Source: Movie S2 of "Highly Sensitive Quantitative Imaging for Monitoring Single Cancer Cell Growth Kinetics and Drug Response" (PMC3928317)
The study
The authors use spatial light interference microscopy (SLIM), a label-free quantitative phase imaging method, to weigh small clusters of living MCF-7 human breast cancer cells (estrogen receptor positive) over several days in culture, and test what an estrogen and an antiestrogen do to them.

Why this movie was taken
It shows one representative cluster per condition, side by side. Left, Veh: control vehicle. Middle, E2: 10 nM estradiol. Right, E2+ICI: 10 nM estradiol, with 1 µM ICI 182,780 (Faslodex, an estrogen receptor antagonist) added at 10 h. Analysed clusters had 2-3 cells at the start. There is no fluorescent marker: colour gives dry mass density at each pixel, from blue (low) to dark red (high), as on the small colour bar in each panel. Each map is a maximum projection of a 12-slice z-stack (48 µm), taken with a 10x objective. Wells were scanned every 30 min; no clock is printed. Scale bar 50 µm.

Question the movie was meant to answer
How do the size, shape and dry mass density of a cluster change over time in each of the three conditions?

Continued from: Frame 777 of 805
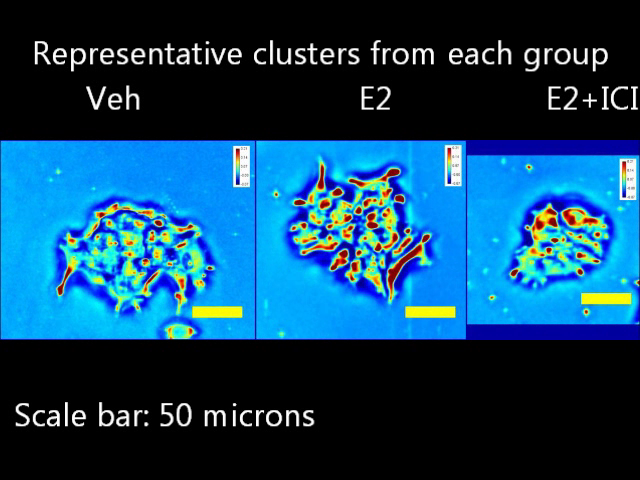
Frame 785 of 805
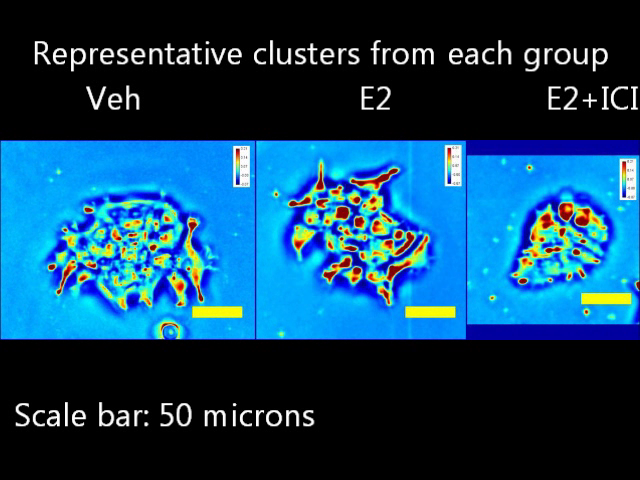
The estradiol colony breaks up its lower flank, and one cell there probably pulls outward on its own adhesion. The elongated ridges give way early to a triangular body with a dense tip; a notch then separates it from its neighbours as the tip thins to a process. The main basal band shortens while the ridge beside it thickens, so load is probably redistributed. Large, rounded foci persist inside, consistent with retained mass.

The vehicle cells pull their dome into a nearly straight roof, and by late in the interval a dense-ended spindle about 80 µm long lines one flank, probably a cell or margin stretched between two anchors. The detached cell is round again, so its re-spreading was brief.

In the E2+ICI colony, the ring opens and two adjoining, very dense round bodies replace it, one bulging at the margin. These could be daughters of a committed cell, but separate cells thickening or dying is equally possible. The basal knob shrinks back, and the colony barely enlarges.

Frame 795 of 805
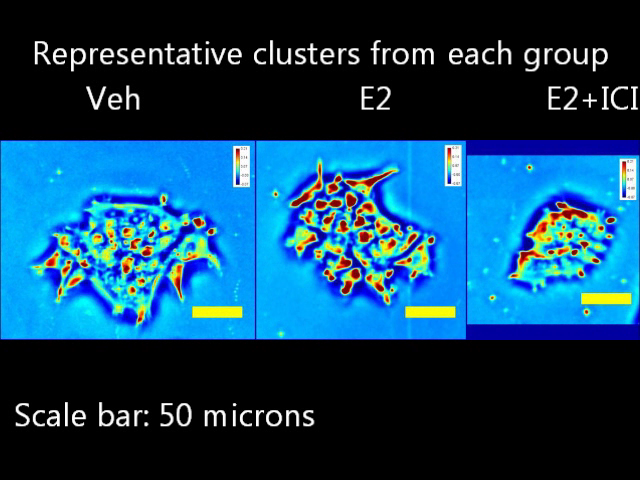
The two dense bodies in the E2+ICI colony flatten, which argues against the death I had left open. They first elongate into lobes at the margin, then give way to a thin dense band there. Daughter cells re-spreading after mitosis would look like this, but so would thick cells relaxing without division. The colony sharpens to a basal corner yet stays about 100 by 80 µm, so restrained growth still fits.

The vehicle cells pull against more widely spaced anchors, widening from about 165 to 190 µm. The flank spindle quickly opens into a broad, low-density body with short processes, favouring a cell over a stretched margin. The base then gathers into one point between inward-bowed edges, probably under actomyosin tension. The detached cell leaves the field.

The estradiol colony breaks its basal bands into rounded foci, then draws in the outward-pulling flank cell and largely fills its notch. Its opposite margin bows inward. Because dense foci persist at similar span, this is probably rearrangement, with accumulated mass retained.

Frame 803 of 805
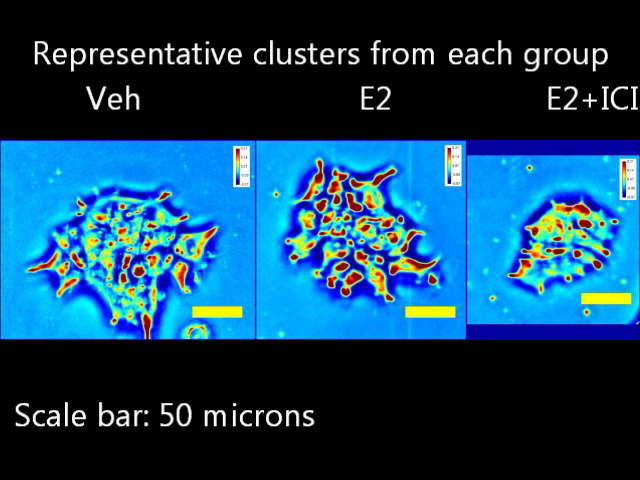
The vehicle colony keeps spreading its pull over long anchors. Its basal point thickens into a dense tail reaching the field's edge, while processes lengthen on both flanks. Its roof quickly relaxes into a low dome, probably as tension shifts. A ring-shaped cell appears near the tail, perhaps the detached cell returning.

The estradiol colony's flank ridges realign. One then becomes an outward-pulling arm, reopening the notch, while the bowed margin becomes shallower as cells bulge into it. Large, dense foci persist across about 150 µm.

The E2+ICI margin briefly raises a dense knob, then thickens over a broader area as elongated ridges gather inside; no daughters can be traced.

I understated slow growth. Vehicle has widened from 60 to about 190 µm, with roughly five times its starting mapped mass, and E2+ICI, now about 105 by 90 µm, has nearly four times its own. Vehicle spans farthest through its processes but covers about the same area as estradiol at roughly two-thirds of the density, so footprint doesn't rank mass. Estradiol carries the most mass and the largest very dense area; E2+ICI is equally dense on average but half the size. ICI appears to restrain growth rather than abolish it.

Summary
MCF-7 colonies grow by making more protein than they lose and by dividing. Adhesion and actomyosin tension meanwhile reshape them, so area and mass can change separately. Estradiol normally drives biosynthesis through estrogen receptor alpha, and ICI blocks and degrades that receptor. No clock is printed, but 188 evenly spaced maps at 30 min each span about 94 h, which puts ICI addition (10 h) near frame 87.

Up to about frame 485 (56 h), reshaping dominated. Both treated clusters repeatedly rounded up and re-spread, while the vehicle island stayed flatter and thinner. The E2+ICI cluster was then the heaviest on the map, but its mass levelled off from about 30 to 65 h. The estradiol cluster passed it near frame 529 (61 h), reaching 110 µm long by frame 559. It then changed from wedge to triangle (661) to four-cornered star (739), ending about 150 µm across and still dense. The vehicle cells gained most of their width late, from roughly 100 µm at frame 687 to 190 µm at frame 803, including long processes. The E2+ICI cluster stayed about 40-65 µm until roughly frame 661, opened to 95 µm by frame 687 (80 h), and ended near 105 by 90 µm.

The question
The movie answers this for one cluster per condition. All three enlarged. Estradiol ended heaviest, many-cornered and filled with large dense foci. Vehicle covered about the same area at roughly two-thirds of that density, with long processes. E2+ICI ended with half the area, at a mean density like estradiol's. Summed over the map, dry mass doubled in about 28 h with estradiol, 32 h in vehicle and 54 h with E2+ICI; vehicle grew fastest late and passed E2+ICI only near 88 h. Frames 1, 485, 687, 759 and 803 show this divergence. It fits slowing, not abolition, of growth by ICI, with no sharp change when it was added. Fulvestrant is likewise cytostatic rather than lethal to MCF-7 in other phase imaging (PMC9360018).

These masses are relative and approximate: the scale clips very dense areas, and thick cells give phase errors. Divisions can't be followed. The companion wide-field movie also shows the smallest relative expansion under E2+ICI, but doesn't show estradiol outpacing vehicle, so that difference is not secure.

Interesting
1. Both treated clusters cycled between tight mounds and spread forms over hours, whereas the vehicle island changed less. The E2+ICI cluster was already throwing out dense lobes before ICI arrived. This could reflect shifting balance between cortical contraction and adhesion; a link to treatment is uncertain. Image many clusters with labelled myosin and E-cadherin, with and without a myosin inhibitor.

2. Under E2+ICI, a rounded bulge (frames 679-691) showed two dense bodies at frame 695 and flattened; a dense-cored ring (751-769) and another pair of dense bodies (785) also flattened. Each lasted about one to three hours. This could be late mitosis, entosis or transient thickening. Flattening argues against death, but I am unsure which applies. Histone and membrane reporters with confocal imaging would distinguish them.

3. The vehicle colony spread into long processes while remaining sparser than the estradiol colony, and a cell at its base separated or passed by (frame 777). Estradiol might favour packing here, yet in other work it dispersed E-cadherin and weakened contacts in MCF-7 cells (PMC8198807), so greater mass alone may explain the density. Confidence is low. Compare integrated mass per area, E-cadherin and cell tracks across replicates, adding ICI alone.

